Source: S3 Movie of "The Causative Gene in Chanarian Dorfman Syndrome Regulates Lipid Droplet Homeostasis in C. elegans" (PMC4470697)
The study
The authors examine what the C. elegans orthologue of human CGI-58, a lipid droplet-associated protein, does in dauer larvae (a non-feeding, stress-resistant stage), in animals with or without the energy-sensing kinase AMPK.

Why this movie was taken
It is one of four live recordings (control daf-2, cgi-58 mutant, AMPK mutant, AMPK; cgi-58 double mutant) made to follow droplets in intact animals rather than after isolation. This one is the AMPK mutant, daf-2; aak(0) (both AMPK alpha subunit genes, aak-1 and aak-2, mutated), with cgi-58 intact. Single panel, shown in grey: the signal is red C1-BODIPY-C12, a fluorescent fatty acid fed to the worms, which the authors use to label lipid droplets in dauer larvae. The animal was filmed 32 hours after the shift to 25°C that induces dauer formation, paralysed with levamisole on an agarose pad, by spinning disk confocal (63x oil objective). The recording covers 15 min; frame interval not stated. No clock or scale bar in the frames.

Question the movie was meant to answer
How do individual lipid droplets behave over 15 min in a living AMPK mutant larva, including their positions, sizes and any contacts between them?

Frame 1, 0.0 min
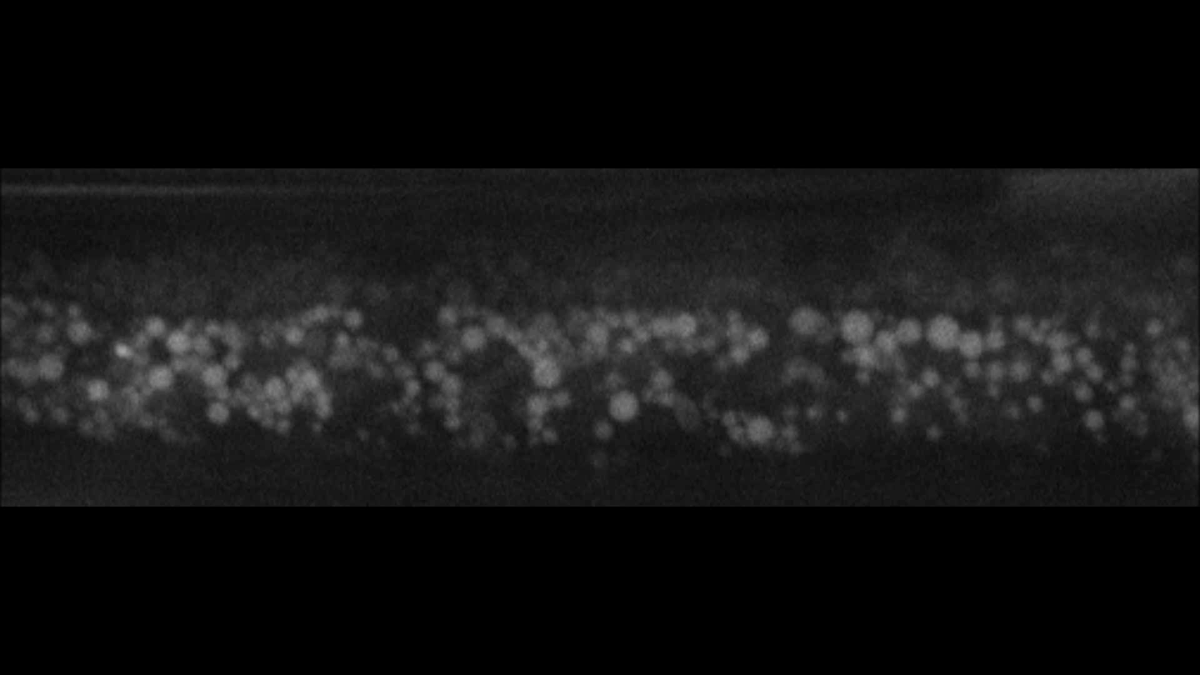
The animal is a larva entering dauer, a stage that does not feed and must live on triglyceride packed into lipid droplets, chiefly in the intestine and hypodermis. Each droplet is a neutral-lipid core under a phospholipid monolayer, where proteins control access to the fat. In mammals CGI-58 coactivates the lipase ATGL there; in C. elegans dauers, earlier work showed that AMPK restrains ATGL-1, so animals without AMPK burn their reserves too fast and die early. This larva lacks AMPK but keeps CGI-58, so the recording asks whether its droplets hold their positions, sizes and contacts over 15 min.

At the start, the tissue still holds many droplets 32 h after the shift, in a band along the body axis, probably intestine, though no marker identifies it. C1-BODIPY-C12 fills them as round discs, consistent with fatty acid incorporated into their cores. Sizes are mixed: a few large droplets sit among many small ones. In the close-up, droplets crowd into chains and clusters around dark spaces, possibly nuclei or other unlabelled organelles. Many appear to touch, but one optical section cannot separate true contact from overlap in depth, and a single frame cannot show fusion, shrinkage or lipid transfer.

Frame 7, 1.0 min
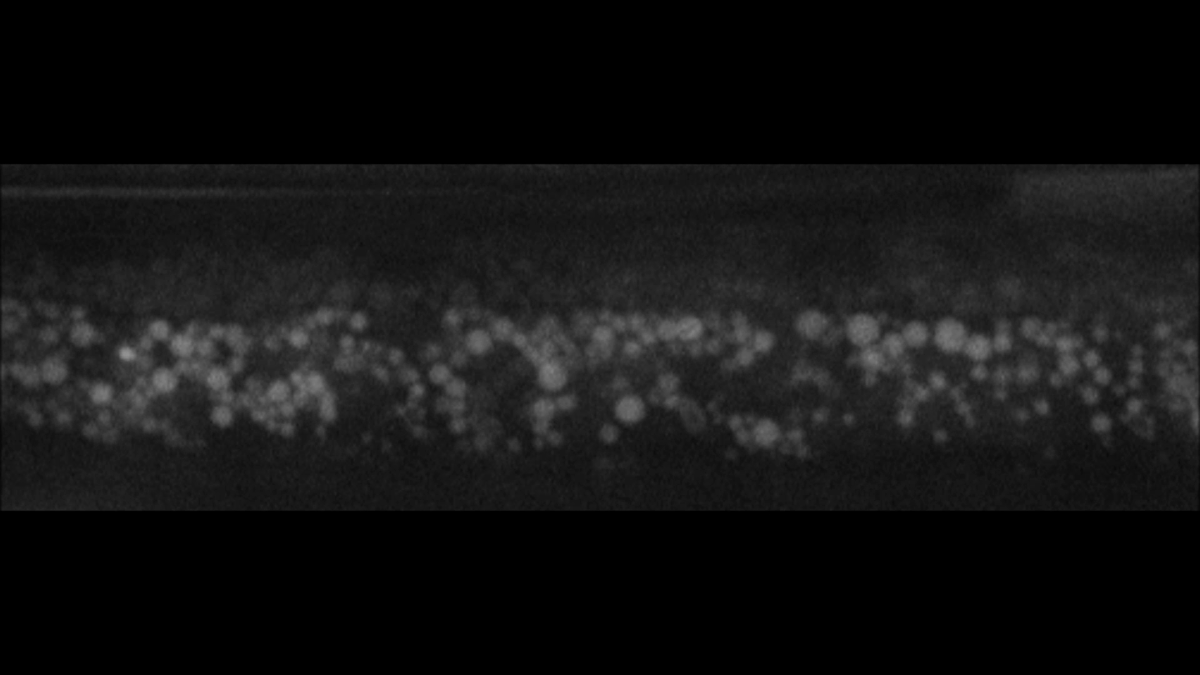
The lipid droplets end this first minute as they began it: the large ones keep their diameters and the same neighbours, and no pair merges or separates. Only two separate pictures, about a minute apart, cover the interval, because the first is held until the second replaces it, so quicker back-and-forth movement would be missed. Between them the droplets shift together and the view enlarges by about 0.4%, similarly along and across the body, so the picture was probably reframed and droplets were not transported within the cells. Droplets and background both dim by about 6%, so this is not lipid loss.

Levamisole paralyses body muscle but should not directly stop transport inside cells, so the unchanged positions suggest that these droplets are crowded or tethered in the cytoplasm. They do not argue against excess ATGL-1 lipolysis in the AMPK mutant: lipases remove fat molecule by molecule, and the premature loss of reserves known from earlier work unfolds over days. Neighbours that are still together after a minute fit stable contact, but could also be packed droplets or overlap in depth.

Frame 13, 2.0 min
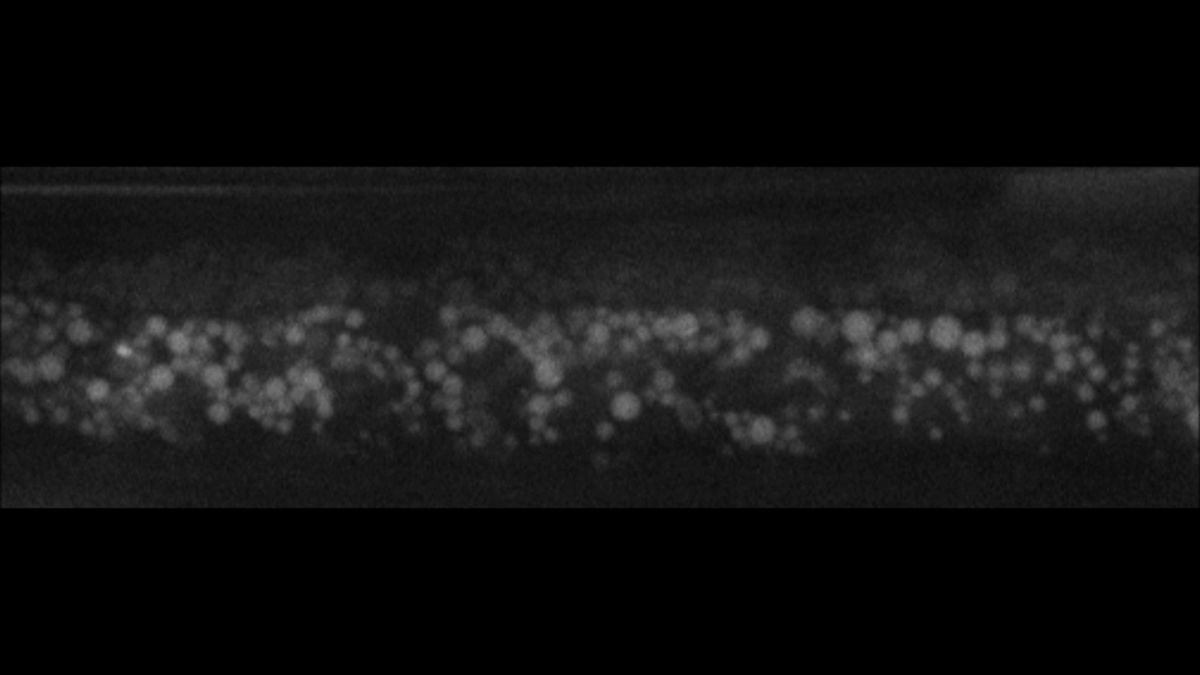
The lipid droplets keep the same sizes and neighbours through the second minute. The whole view shifts by similar amounts along and across the body and carries large droplets, small droplets and the dark spaces between them together, so again no droplet is seen travelling within its cell. One small, very bright body beside a droplet cluster keeps its distance from its neighbours too. It may be a droplet especially rich in C1-BODIPY-C12 or a lysosome-related gut granule, which BODIPY fatty acids label more strongly than droplets in wild-type worms (PMC3004847); this label alone cannot tell them apart.

The unchanged pairs say something about contact. When droplets coalesce, two outlines become one, but in these larvae rounding may be slow: in the companion recording of the AMPK; cgi-58 double mutant, two large droplets that appear to merge still share an elongated outline three minutes later. No resolved pair here has joined even to that extent. Slow lipid transfer of the kind CIDE proteins drive in mammalian adipocytes remains possible, since it can take many minutes and would change diameters only gradually.

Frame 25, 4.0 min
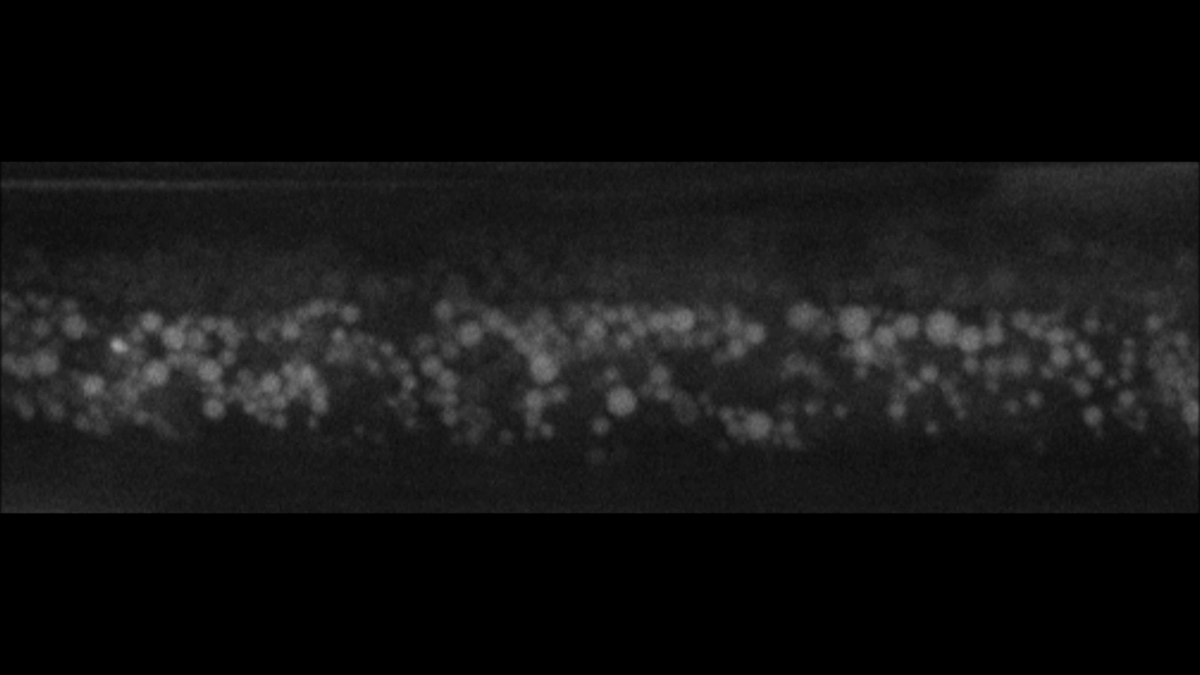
The droplets keep their sizes and partners through two more minutes. The view shifts slightly between pictures, again without any droplet moving relative to its neighbours. The ring of droplets around a small dark space keeps its shape, so that space is probably occupied by an unlabelled organelle that holds the droplets in place, rather than by free cytosol. Small droplets at the edge of one cluster blur slightly near 3 min but are as distinct again by 4 min, so they did not fuse. Outside the droplet band, the edge of a hazy, out-of-focus region slides along the body by about a fifth of a large droplet's diameter relative to the droplets. It may belong to another tissue or a neighbouring animal, so not everything in view moves with this droplet-bearing tissue.

Small droplets beside larger ones show no measurable shrinkage, so any lipid transfer between them is too slow to detect here. Lipolysis could still be running: if a droplet emptied steadily over several days, two minutes would remove well under 0.1% of its volume, far below what this image can resolve.

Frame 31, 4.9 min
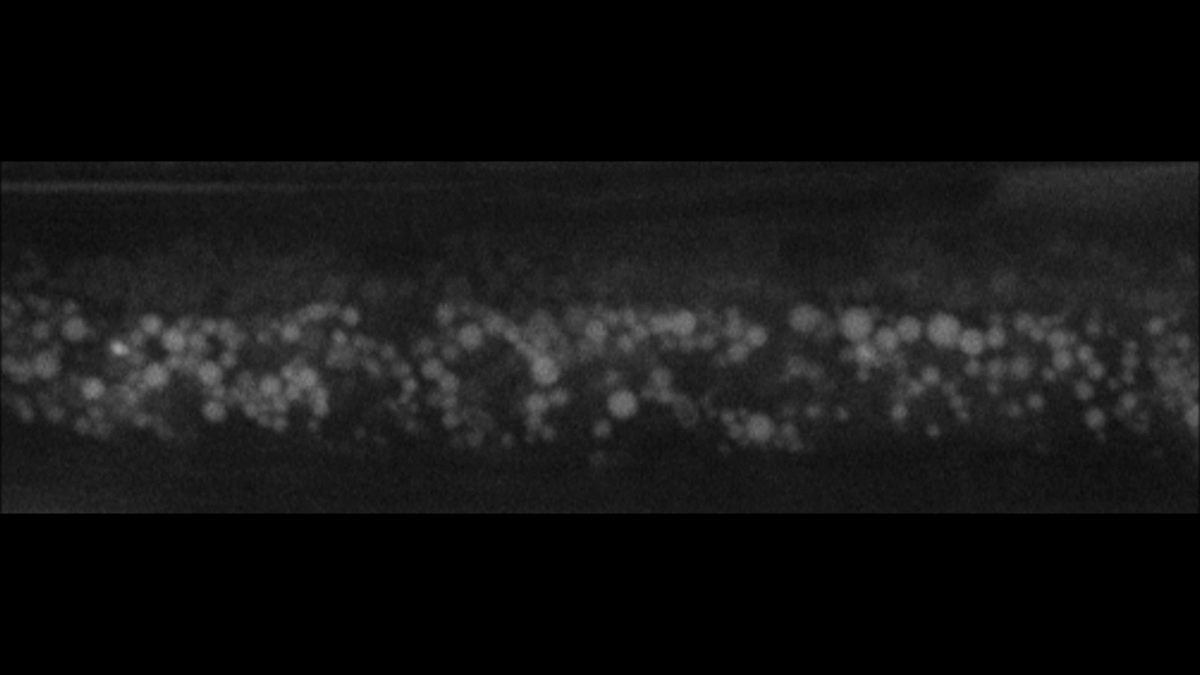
The lipid droplets keep their sizes and neighbours through this minute, with no fusion, separation or transport within a cell. The view shifts sideways and enlarges very slightly, by about 0.2% along the body. It does not narrow across the body as expected if the larva stretched, so this is better explained by magnification of the picture than by body strain. The droplets stay equally sharp, and none dims in a way that would suggest lipid loss.

The large droplet lying apart from the main clusters also holds its place beside its small neighbour. Crowding by other droplets in this plane therefore cannot fully explain the lack of movement. A micrometre-sized droplet floating freely in cytoplasm would be expected to wander visibly within minutes, so this one is probably confined by unlabelled organelles, cytoskeleton or droplets above and below. Such confinement says nothing about whether ATGL-1 is active on its surface.

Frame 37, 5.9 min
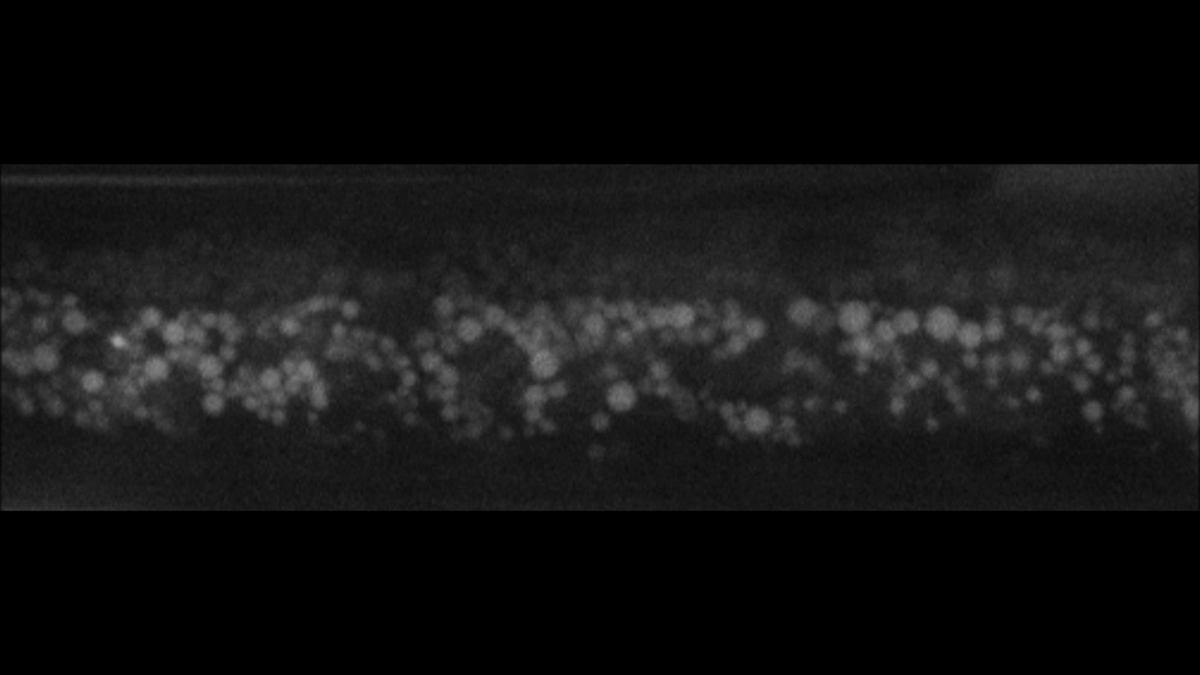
The lipid droplets again keep their sizes and partners, and no pair fuses or parts. Nearly all the displacement is a sideways shift of the whole view: a faint line running along the body outside the droplet band, perhaps at the body surface, moves by the same amount as the droplets. The droplets are therefore not transported inside their cells, although this shift could be movement of the animal or only a change in how the picture is framed.

The signal also stays uneven between neighbours. The small, very bright body remains much brighter than the droplets around it, and a dim oval body near the isolated large droplet stays dim. If those bodies were openly exchanging labelled lipid with their neighbours, the differences should begin to even out. Their persistence fits separate stores, each with its own surface, although the dim one may simply lie out of focus. Slow transfer, and lipolysis by ATGL-1, remain below what one minute can reveal.

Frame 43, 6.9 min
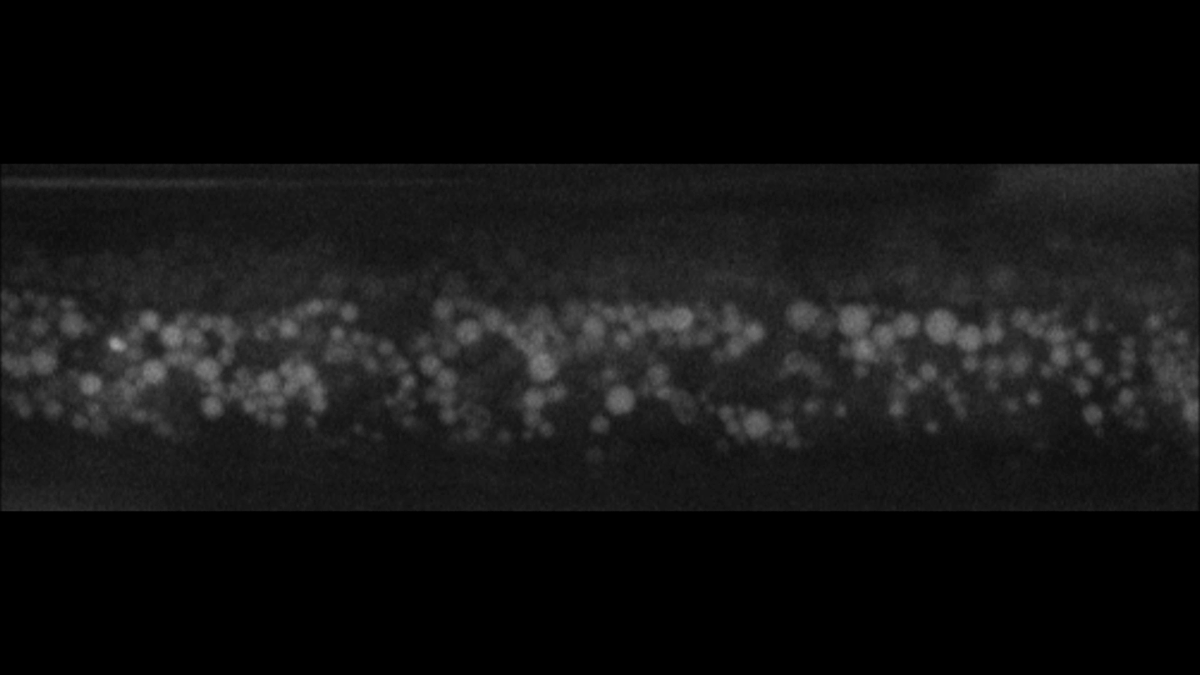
The lipid droplets remain in place inside their cells: the large ones keep their diameters, and no resolved pair fuses or parts. Droplets, dark spaces and the line along the body shift sideways together, and the view enlarges by about 0.2%. Without narrowing across the body, this is better explained by the picture's magnification than by relaxation or stretching of the larva, so it reports nothing about muscle.

Small droplets around the dark spaces stay as sharp as before within the noise, and none grows at a neighbour's expense, as would be expected if one had absorbed another. The very bright body still stands out from its neighbours, and the dim oval body keeps its low signal, so labelled lipid is not visibly spreading between them. This supports separate stores, although a minute is short for slow transfer or lipolysis by ATGL-1.

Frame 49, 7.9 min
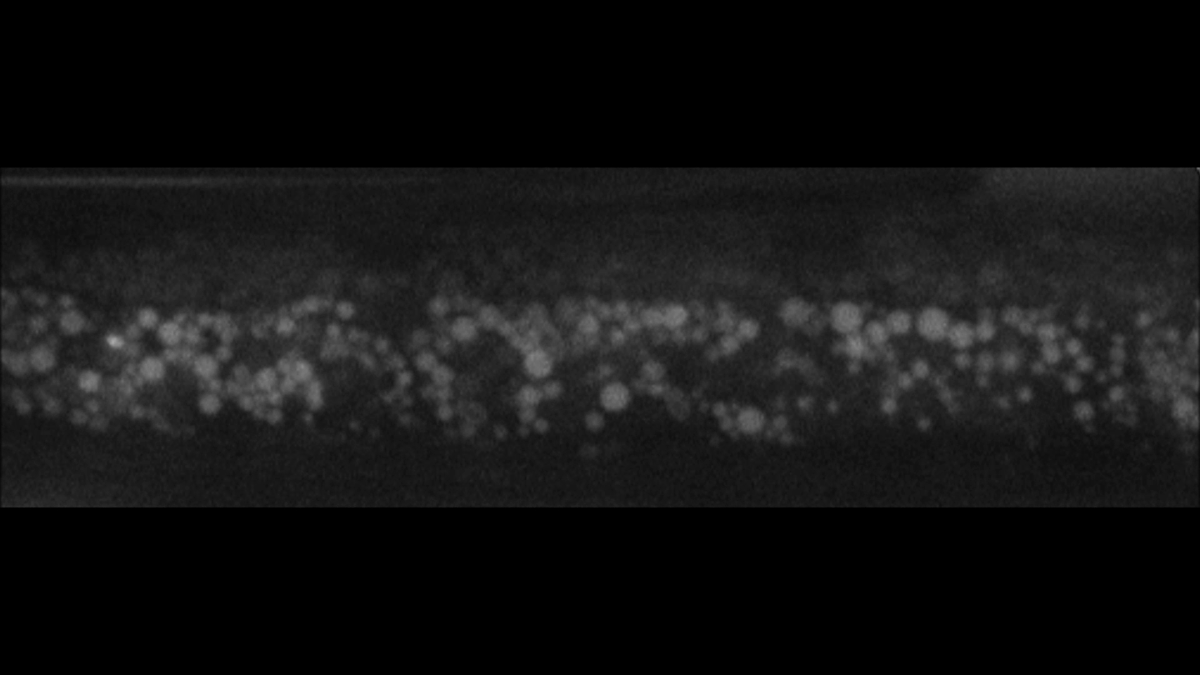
The lipid droplets keep their diameters and partners for another minute. The view shrinks by about 0.8%, and the distances between droplets shrink by nearly the same fraction along and across the body. A larva shortened by its muscles would be expected to thicken, since its fluid-filled body keeps its volume, so this is better explained by magnification of the picture. Levamisole does contract body-wall muscle, and in adult worms it shortens the body by several percent over minutes to hours (PMC10486475), but nothing here shows that happening.

Once the shared change of scale is set aside, each droplet sits where it did among its neighbours, as expected if it is held by surrounding cytoplasm and organelles. Small droplets beside the large ones, and the dim oval body, do not change beyond the noise. Neither fusion nor ATGL-1 lipolysis is visible.

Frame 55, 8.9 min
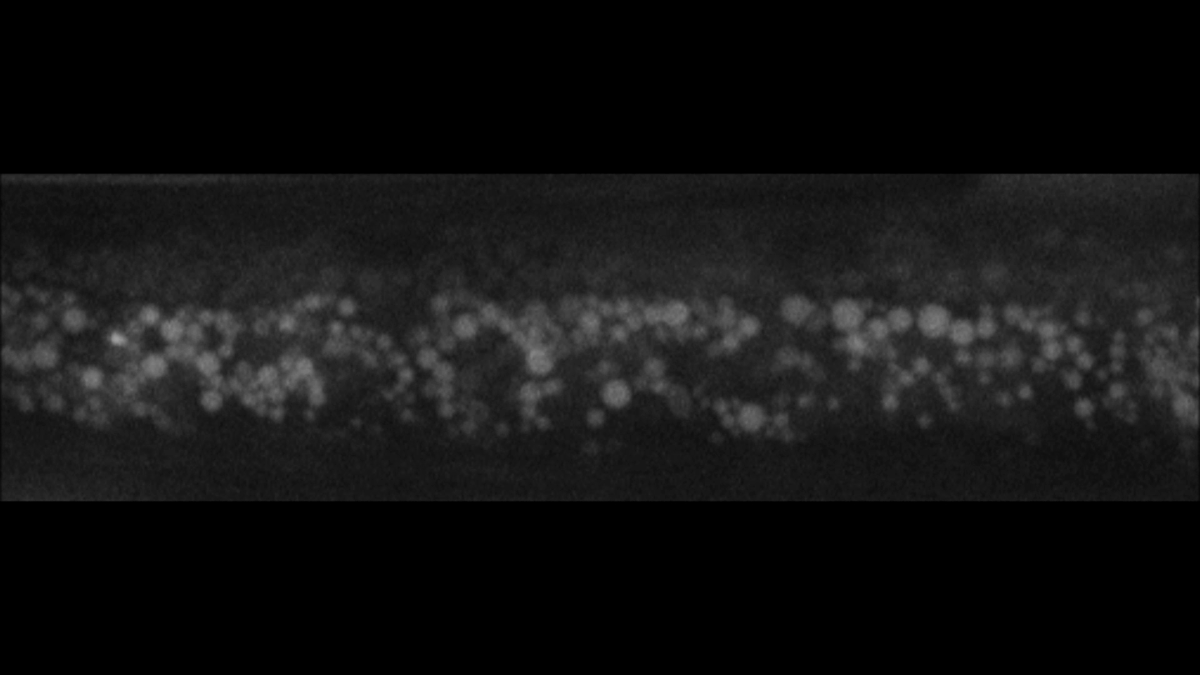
The lipid droplets hold their places and sizes inside the larva through this minute. The view shrinks by another 0.2% or so along the body, and also shrinks across it rather than widening. This again fits a change of picture scale and not muscle contraction under levamisole. The sideways shift is shared with the line along the body and involves the whole view.

The large droplets keep their diameters and partners. Beneath one pair, the small droplets stay as distinct as before within the noise, and no two outlines join into one. A merged pair need not round up quickly, so the useful sign is loss of the gap between them together with a lasting joint outline, and none appears. With CGI-58 intact, gradual ATGL-1 lipolysis remains undetectable at this scale.

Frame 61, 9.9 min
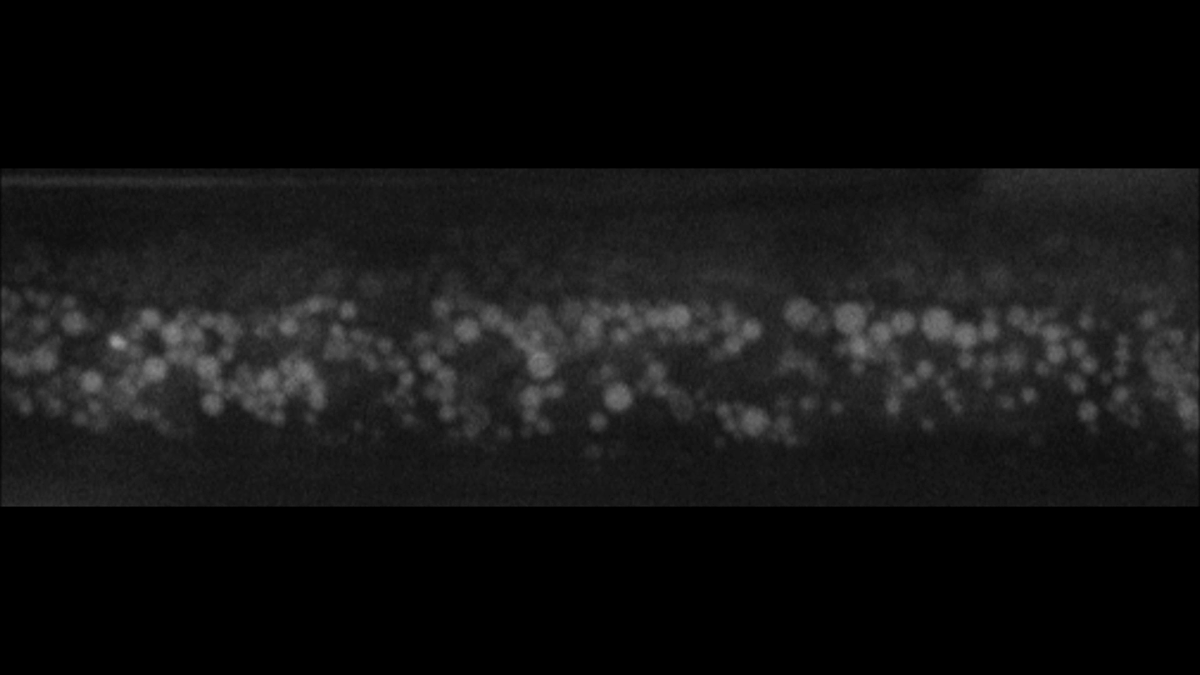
The lipid droplets still do not move relative to one another, and no pair fuses or separates. The view enlarges by about 0.4% along the body and by at least as much across it, so the droplets spread apart on the picture without any strain of the larva. Such changes cannot be read as muscle contraction or relaxation.

The large droplets keep their diameters and partners through the change of scale, as expected if surrounding cytoplasm and organelles confine them. The ring of small droplets around its dark space keeps its shape and its members, so the unlabelled body inside it, if there is one, has not moved or collapsed either. No droplet in the cluster grows while a neighbour shrinks, so neither fusion nor lipid transfer is detectable, and net lipolysis remains too slow to see in a minute.

